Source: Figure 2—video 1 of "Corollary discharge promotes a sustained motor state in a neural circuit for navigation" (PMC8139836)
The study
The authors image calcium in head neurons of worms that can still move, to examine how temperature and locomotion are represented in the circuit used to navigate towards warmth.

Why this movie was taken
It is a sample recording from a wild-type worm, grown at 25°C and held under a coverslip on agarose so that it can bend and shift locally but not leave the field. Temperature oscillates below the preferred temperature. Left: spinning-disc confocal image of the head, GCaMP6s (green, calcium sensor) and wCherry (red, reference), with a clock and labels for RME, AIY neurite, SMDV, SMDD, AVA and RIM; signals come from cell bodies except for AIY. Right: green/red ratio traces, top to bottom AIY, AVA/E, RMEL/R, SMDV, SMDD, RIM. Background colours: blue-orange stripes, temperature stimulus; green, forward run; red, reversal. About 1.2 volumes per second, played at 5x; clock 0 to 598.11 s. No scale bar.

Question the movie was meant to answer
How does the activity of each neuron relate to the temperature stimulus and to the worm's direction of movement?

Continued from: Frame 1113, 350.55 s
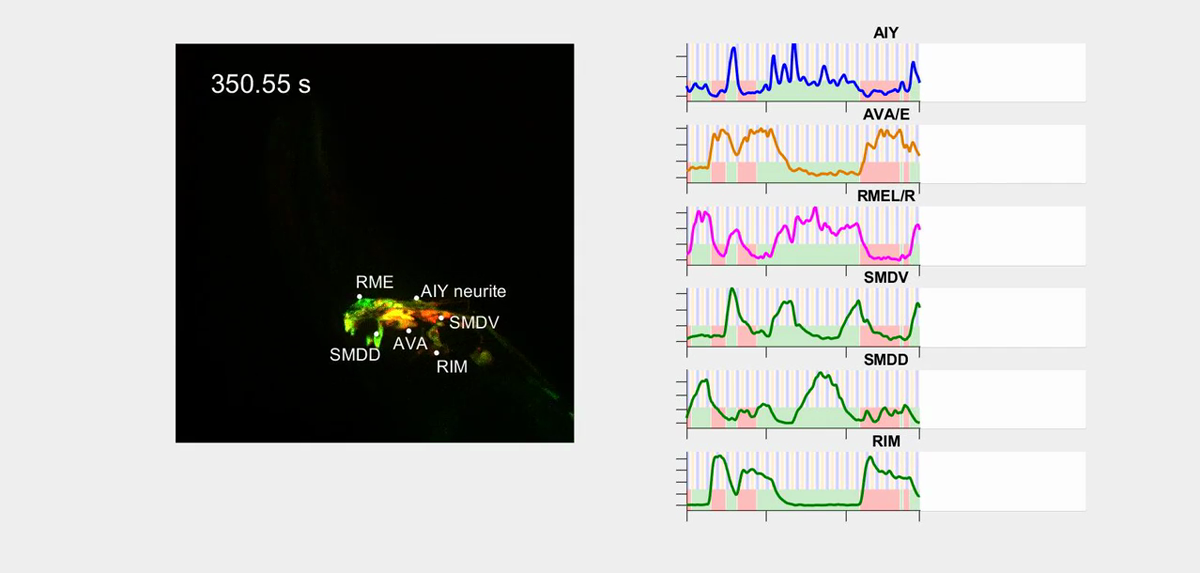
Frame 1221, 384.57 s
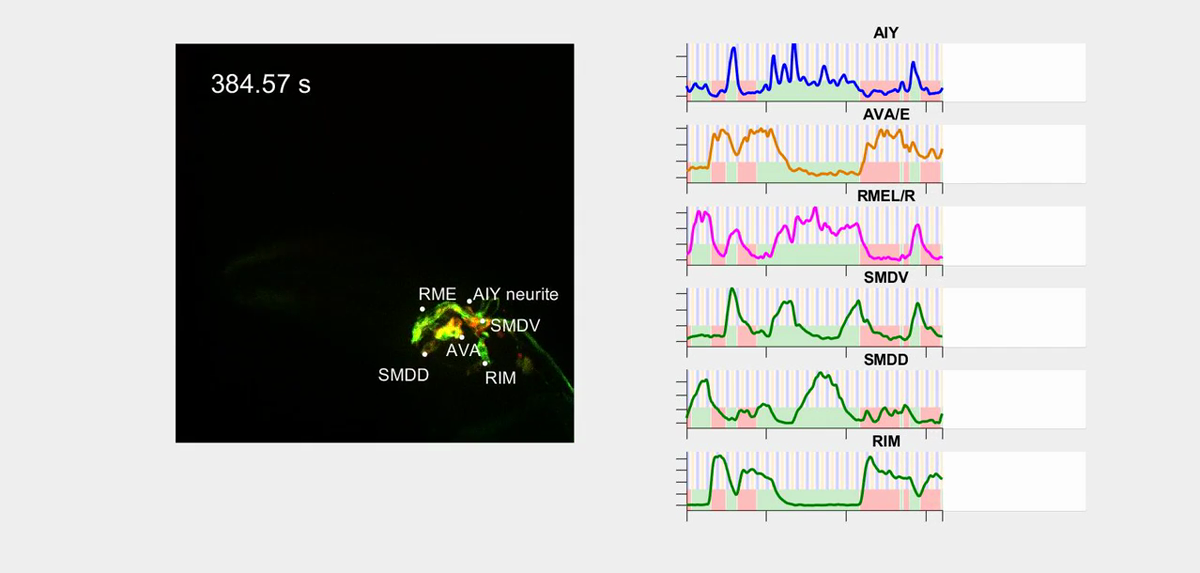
The circuit drops back into reversal almost as soon as the ventral turn finishes. Reversal is scored from about 351 s, and RIM has already turned upward at about 349 s, climbing from its dip to a plateau as its soma regains strong GCaMP6s. AVA/E behaves differently: it keeps sinking until about 358 s, then recovers only partly. RIM therefore leads by nearly 10 s here, so electrical coupling alone does not set both cells' calcium. RIM's recovery may help start or reinforce a reversal begun while AVA/E was still elevated.

RMEL/R and SMDV fall to baseline, consistent with head motor inhibition, possibly by RIM tyramine. The soma beside the SMDD label fades with the SMDV trace, again supporting exchanged labels. The faint nose uncurls past the body axis to a slight dorsal tilt by about 365 s, tilts ventrally again near 373 s, then swings back dorsally as SMDD ticks up. SMDV stays low during that ventral tilt, so other head motor neurons probably help.

AIY decays and stays low through about two temperature cycles, consistent with its suppression during reversal.

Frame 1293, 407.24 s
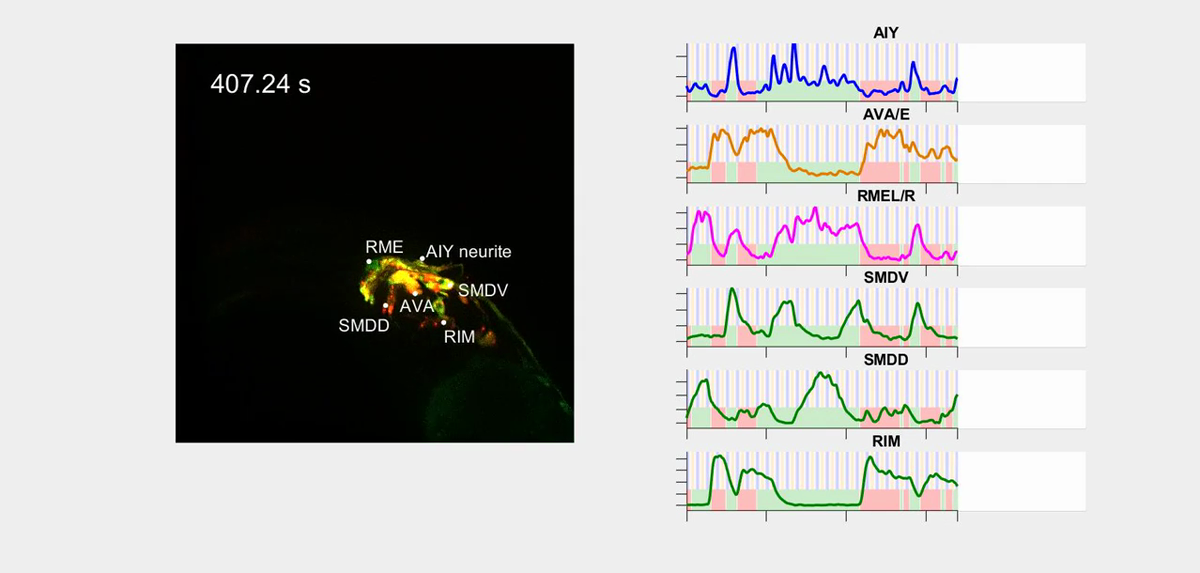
The circuit leaves reversal hesitantly and ends by pairing forward drive with a dorsal bend. After a brief forward bout, the worm is scored reversing again from about 390 to 399 s, and AVA/E makes a modest rise around that bout. RIM only declines and its soma dims, so a short reversal does not need a new RIM rise here. Forward movement then resumes near 401 s and the nerve ring advances noseward, although both cells remain well above baseline.

SMDD climbs steeply from about 400 s while SMDV stays at baseline. The faint nose, roughly in line with the body during the reversal, then swings dorsally, probably under SMDD drive. The soma beside the SMDV label brightens in GCaMP6s while the one beside SMDD stays wCherry-dominated, again fitting exchanged labels.

RMEL/R makes a small bump and begins recovering. AIY rises with the new forward bout, but only to about a third of its range, well below its earlier large transients. It does so during a dorsal bend, so ventral-bend feedback is not required for AIY to rise; the return to forward movement is the common factor.

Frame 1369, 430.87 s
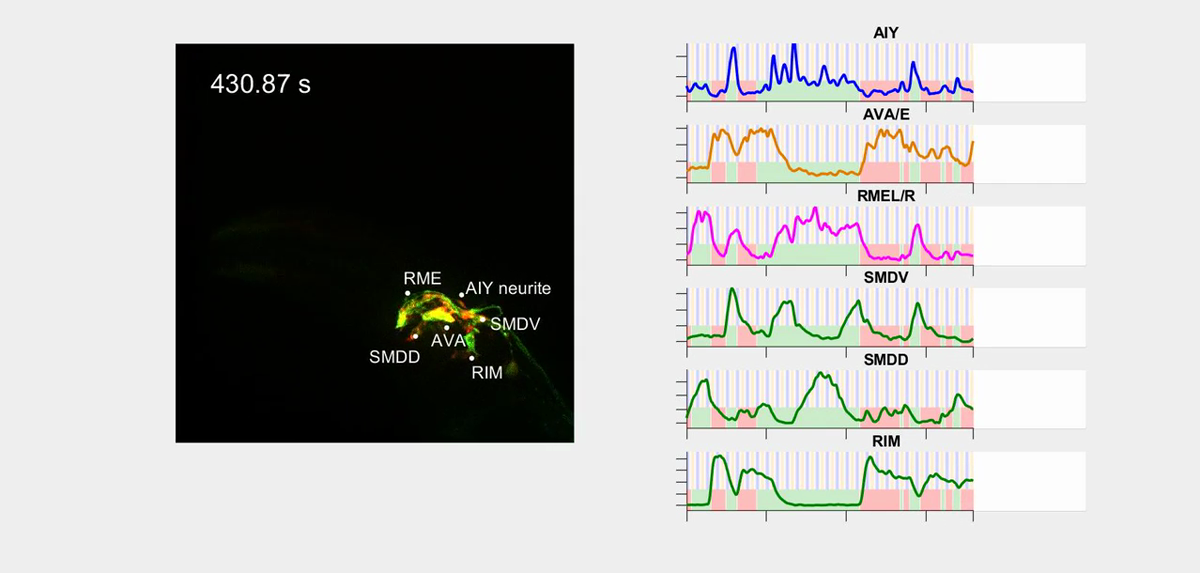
The circuit abandons the forward bout within seconds and returns to reversal, with RIM again leading AVA/E. The worm is scored reversing from about 412 s and the nerve ring withdraws steadily from the nose. RIM turns upward at about the same time, and its soma regains strong GCaMP6s. AVA/E keeps falling until about 419 s, then climbs steeply after 425 s. As near 351 s, AVA/E's residual activity, RIM or cells not measured here may therefore start the reversal, with the AVA/E surge reinforcing it later.

SMDD peaks near 409 s and declines, while the faint nose relaxes quickly from its dorsal bend to the body axis by about 414 s, then drifts dorsally again. The soma beside the SMDV label is less strong in GCaMP6s than at the SMDD peak, again fitting exchanged labels. SMDV stays low and RMEL/R subsides after a small bump, consistent with renewed head motor inhibition.

AIY declines from its modest peak and stays low during the reversal.

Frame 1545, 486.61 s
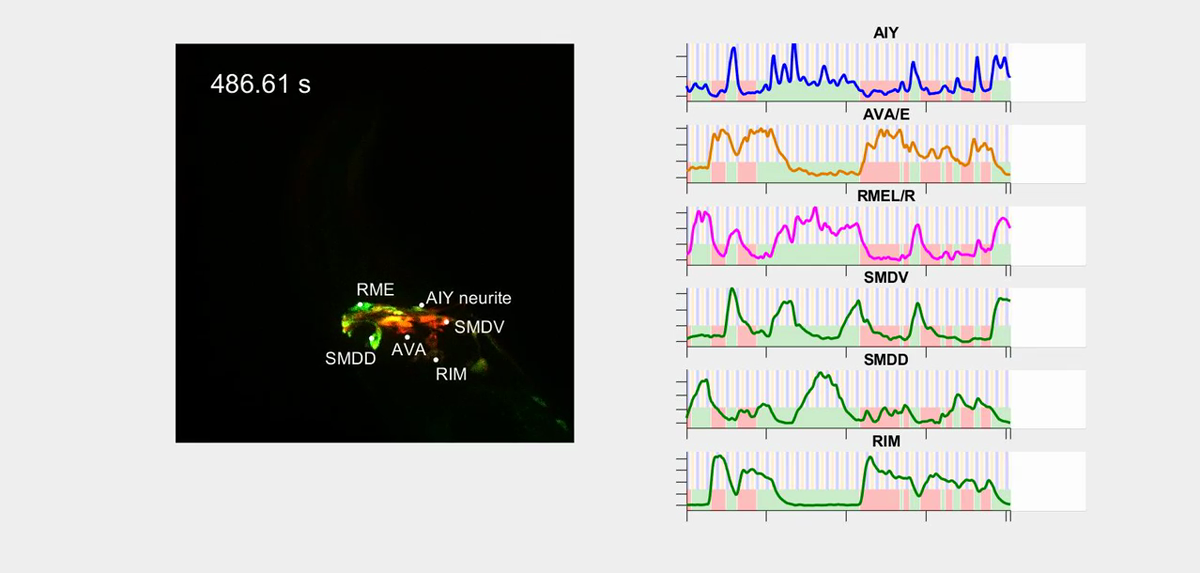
The circuit flickers between forward and reverse before settling into a forward run through a ventral turn, and AIY activity follows each return to forward movement. AIY fires near 436 s in a brief forward bout, stays quiet during the next reversal (about 441–457 s), then peaks near 466 and 478 s once forward movement resumes. The 436 and 466 s peaks are two temperature cycles apart, so the reversal may have masked a cycle of input. However, both begin within seconds of a forward onset, at a different stimulus phase from the peaks in the earlier long run, so the motor switch itself may trigger them. The 478 s peak comes only 12 s later and nearer that earlier phase. The first two come while AVA/E and RIM are still above baseline, so whole-circuit reversal shutdown is not required.

The faint nose already tilts ventrally during the reversal, with SMDV still low. SMDV therefore probably sustains or deepens the bend, while other head motor neurons may start it. SMDV and RMEL/R then climb as SMDD, AVA/E and RIM fall to or near baseline, and the RIM soma and nerve-cord processes lose GCaMP6s. The soma beside the SMDD label brightens with the SMDV trace, again fitting exchanged labels.

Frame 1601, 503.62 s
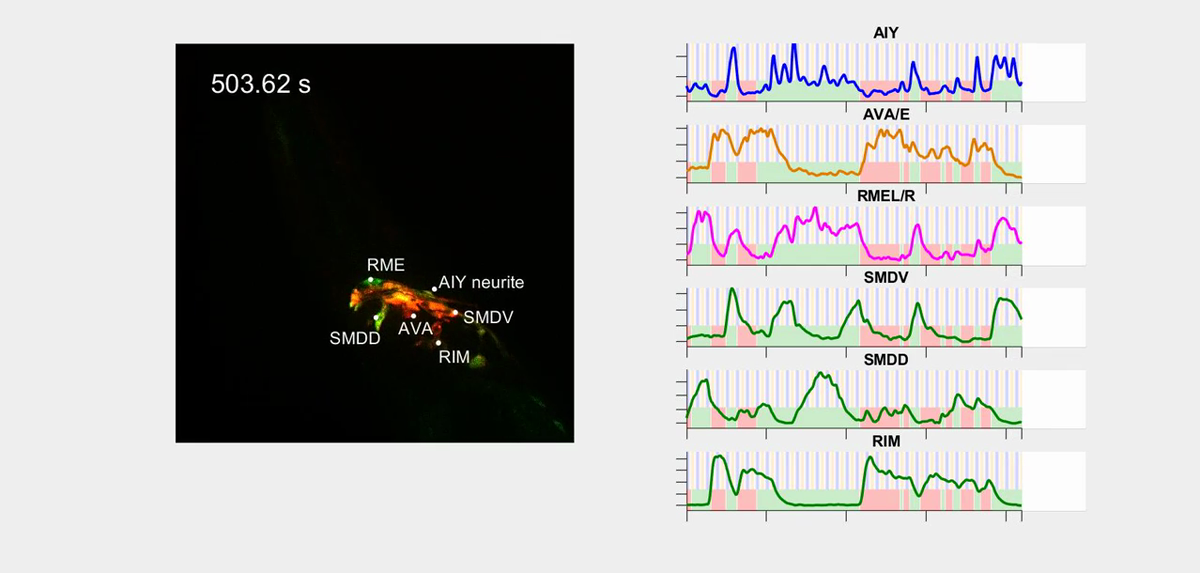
The circuit stays in its forward run while the ventral bend begins to unwind, and AIY makes a third successive peak. AIY peaks near 491 s, about 13 s after its 478 s peak, then falls to an intermediate level. This peak falls at nearly the same stimulus phase as those of the earlier long run, as if AIY has moved from responding to the motor switch to following temperature, probably through AFD. The nose is still curled ventrally and SMDV is near its plateau, so bending is unlikely to set this rhythm.

From about 495 s the faint nose uncurls as SMDV calcium falls and the soma beside the SMDD label loses GCaMP6s, although the head as a whole still leans ventrally at the end. SMDD stays at baseline, so the nose probably unwinds by release of ventral drive, perhaps helped by unmeasured dorsal motor neurons. The nerve ring also advances noseward.

RMEL/R drops to less than half its peak by about 502 s although AVA/E and RIM are near baseline. Reversal-linked inhibition therefore cannot explain every RMEL/R decline; coupling to head bending is likelier here.

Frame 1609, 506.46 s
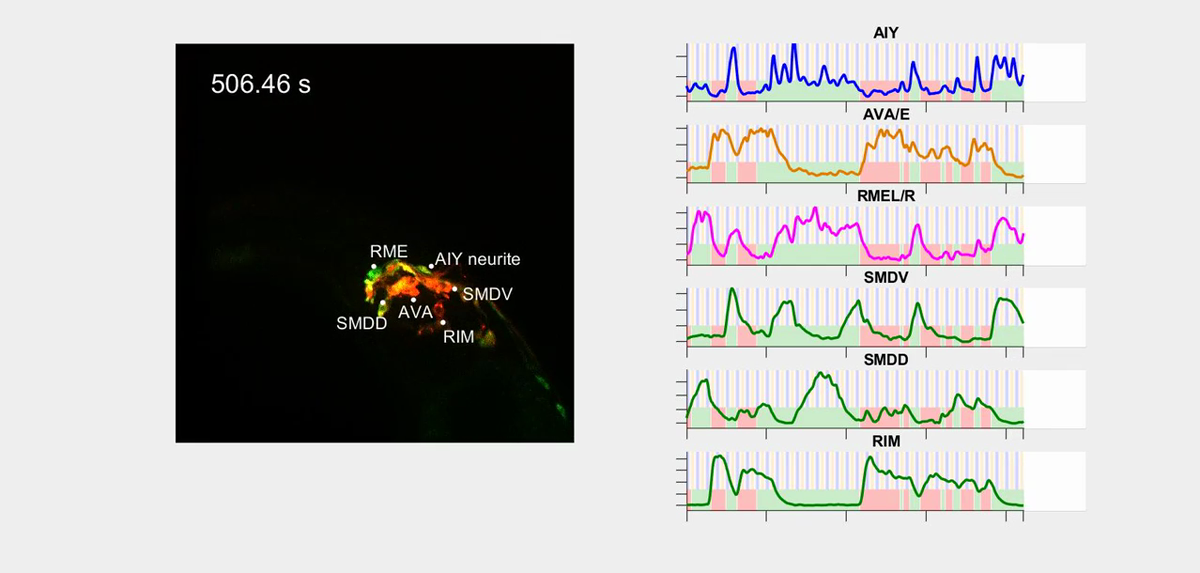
The forward-running worm swings its head from a ventral lean, across the body axis, into a dorsal bend, still with no detectable SMDD recruitment. Within 3 s the faint nose swings steadily away from the side carrying AIY and the nerve-cord processes. SMDV calcium falls to roughly half its plateau, and the soma beside the SMDD label dims in GCaMP6s, while the SMDD trace stays flat. Release of ventral drive could start this swing, but passing the axis probably needs dorsal muscle force, perhaps from unmeasured head motor neurons or from SMDD activity too small or recent to show.

AIY turns upward about 15 s after its 491 s peak, possibly a fourth response to the temperature cycle. It rises as the head bends dorsally, so a ventral bend is not required.

AVA/E and RIM stay at baseline, so reversal drive is absent. RMEL/R turns upward from its trough as the head crosses to the dorsal side, and the cell beside the RME label looks stronger in GCaMP6s. It also rebounded with the ventral-to-dorsal swing near 161 s, which supports coupling between RMEL/R and head bending.

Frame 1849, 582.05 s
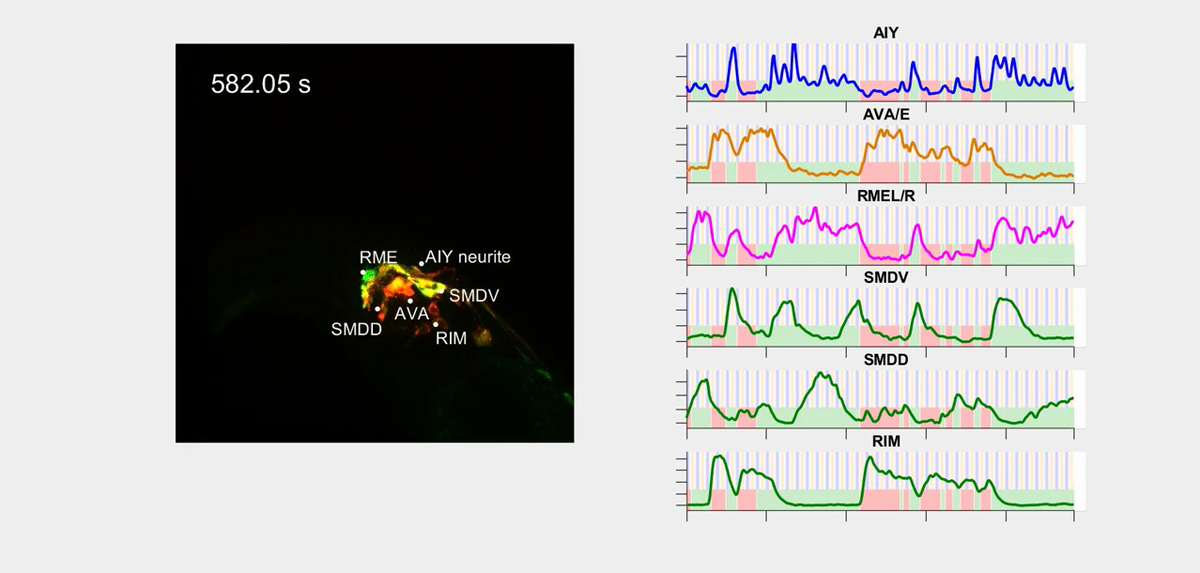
The worm sustains its forward run and holds its head in a dorsal bend while motor drive passes slowly from SMDV to SMDD, as in the run that began near 160 s. SMDV calcium decays to baseline by about 530 s. SMDD lifts slightly by 517 s, wavers, then ramps to roughly half its axis range. The dorsal swing therefore preceded most SMDD calcium, so SMDD probably sustains the bend, or reports it through feedback, more than it starts it. The soma beside the SMDV label gains GCaMP6s as the one beside SMDD loses it, again fitting exchanged labels.

AIY's responses near 506, 521 and 536 s are modest, but larger peaks return near 553 and 568 s. All come about one temperature cycle apart, at a late but similar stimulus phase. AIY's response size thus changes within one run while its timing stays tied to temperature, and the recovery makes simple adaptation an incomplete explanation.

RMEL/R recovers in ripples, while AVA/E and RIM stay near baseline, so the reversal circuit remains off through several temperature cycles.

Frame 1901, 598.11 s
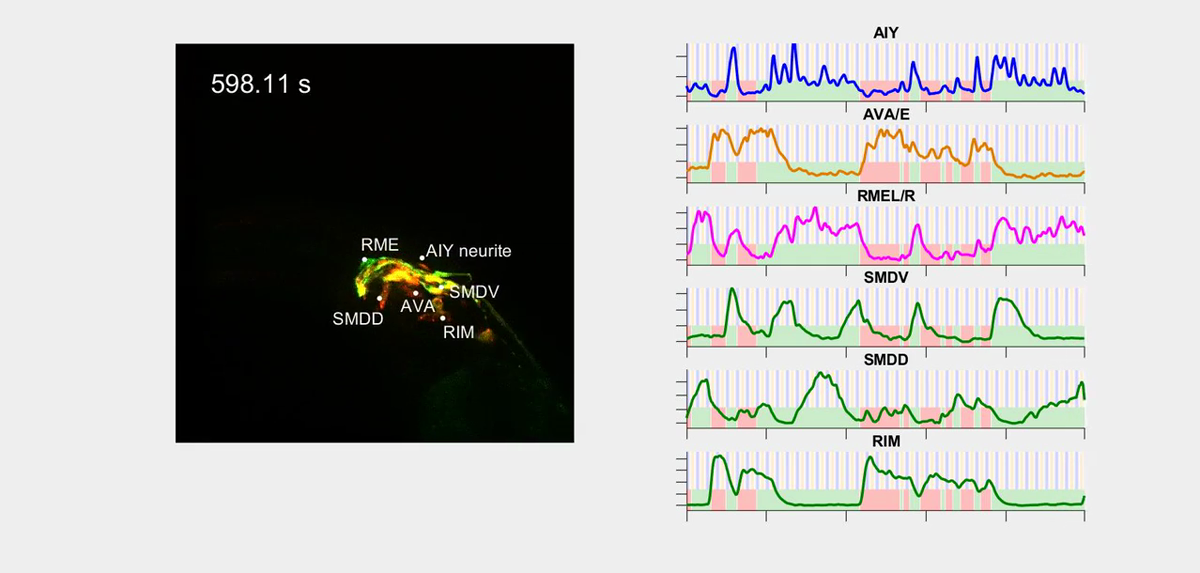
The circuit may be starting to leave its long forward run as the recording ends. RIM stays at baseline until the last few seconds, then ticks up with a smaller rise in AVA/E, and processes along the nerve ring and ventral cord show more GCaMP6s. This resembles earlier reversal onsets, but no reversal is scored and the rise is too brief to confirm a switch. The nerve ring also changes shape abruptly after about 593 s, so motion or a new focal plane could contribute.

SMDD completes its slow ramp with a steep climb to about four-fifths of its highest level near 594 s, then drops, while SMDV stays at baseline. The faint nose is curled strongly dorsally at about 589 s and straightens from about 593 s, so dorsal drive and the dorsal bend both ease just before the possible switch. RMEL/R eases from its peak before RIM rises, so that decline needs no reversal signal.

AIY sinks to a low level despite continued forward movement, showing again that the forward state does not guarantee temperature responses.

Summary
The head circuit combines a temperature pathway, probably AFD to AIY, with motor-state neurons that set crawling direction. The longest-quiet forward states ended with joint AVA/E and RIM surges, from about 32 and 260 s, while RMEL/R fell. AVA/E and RIM decayed slowly, staying elevated into later forward movement, then remained near baseline in the long runs (about 160–258 s and 485–593 s). RMEL/R was generally high in those runs.

The head held ventral or dorsal bends for tens of seconds in forward runs, joined by swings of about 3 s, and tilted slowly back and forth in reversals. SMDV rose during ventral bends, peaking near 68, 154, 257, 347 and 472 s. SMDD rose during dorsal ones, peaking near 28, 201, 409 and 594 s. Both lagged head position by about 5–6 s.

AIY was mostly quiet in reversals. It fired around most returns to forward movement and then, within runs, about once per 15 s temperature cycle (130–160 and 478–568 s, with varying size). Between 350 and 458 s the worm switched direction repeatedly. A small RIM and AVA/E rise ended the recording, with no reversal scored.

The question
Largely answered for movement, partly for temperature. AVA/E and RIM track reversal onset, shown at 274.96 s, and are off during long runs, but they outlast reversals, shown between 106 and 159.69 s. RMEL/R broadly tracks forward movement, with additional dips within runs. SMDV and SMDD follow ventral and dorsal head posture rather than direction. None of these five traces follows every temperature cycle. AIY carries two signals. One is a transient at forward onset, which also appears in the companion worm at constant temperature and so needs no thermal oscillation. The other is a thermal rhythm within forward runs, mostly peaking 2–5 s after the middle of one fixed half-cycle (159.69 and 503.62 s) and nearly absent in reversals. In the companion RIM-ablated worm, AIY follows the oscillation strongly in both directions, which suggests that RIM helps suppress it. The absolute thermal phase is not given here, so whether AIY prefers warming or cooling is unresolved, and each condition is one worm.

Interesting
1. RIM turned upward nearly 10 s before AVA/E near 349 and 410 s, although they rose together from about 32 and 260 s. RIM may start or reinforce reversals through inputs other than AVA/E coupling. Confidence is moderate, because the AVA/E signal is mixed and calcium is slow. Separate AVA and AVE imaging, with gap junctions removed, would test this.

2. AIY's first peaks after the onsets near 432 and 458 s fell at a different stimulus phase from peaks later in runs, and later responses shrank and recovered within one run (506–568 s). AIY may switch from reporting the motor change to reporting temperature, with another slow process setting its gain. Confidence is moderate. Imaging AFD and AIY together, with RIM silenced, would separate sensory, motor and spontaneous parts.

3. Head swings preceded most SMDV and SMDD calcium. SMD cells may sustain, or sense, bends that RMD or SMB start; SMDD is reported to be stretch-sensitive (PMC6010301). Confidence is moderate: calcium lags activity. The image labels SMDV and SMDD are very probably exchanged, because each soma follows the other trace and SMDV somata lie dorsally. Fast voltage or calcium imaging with SMD silencing would test this.

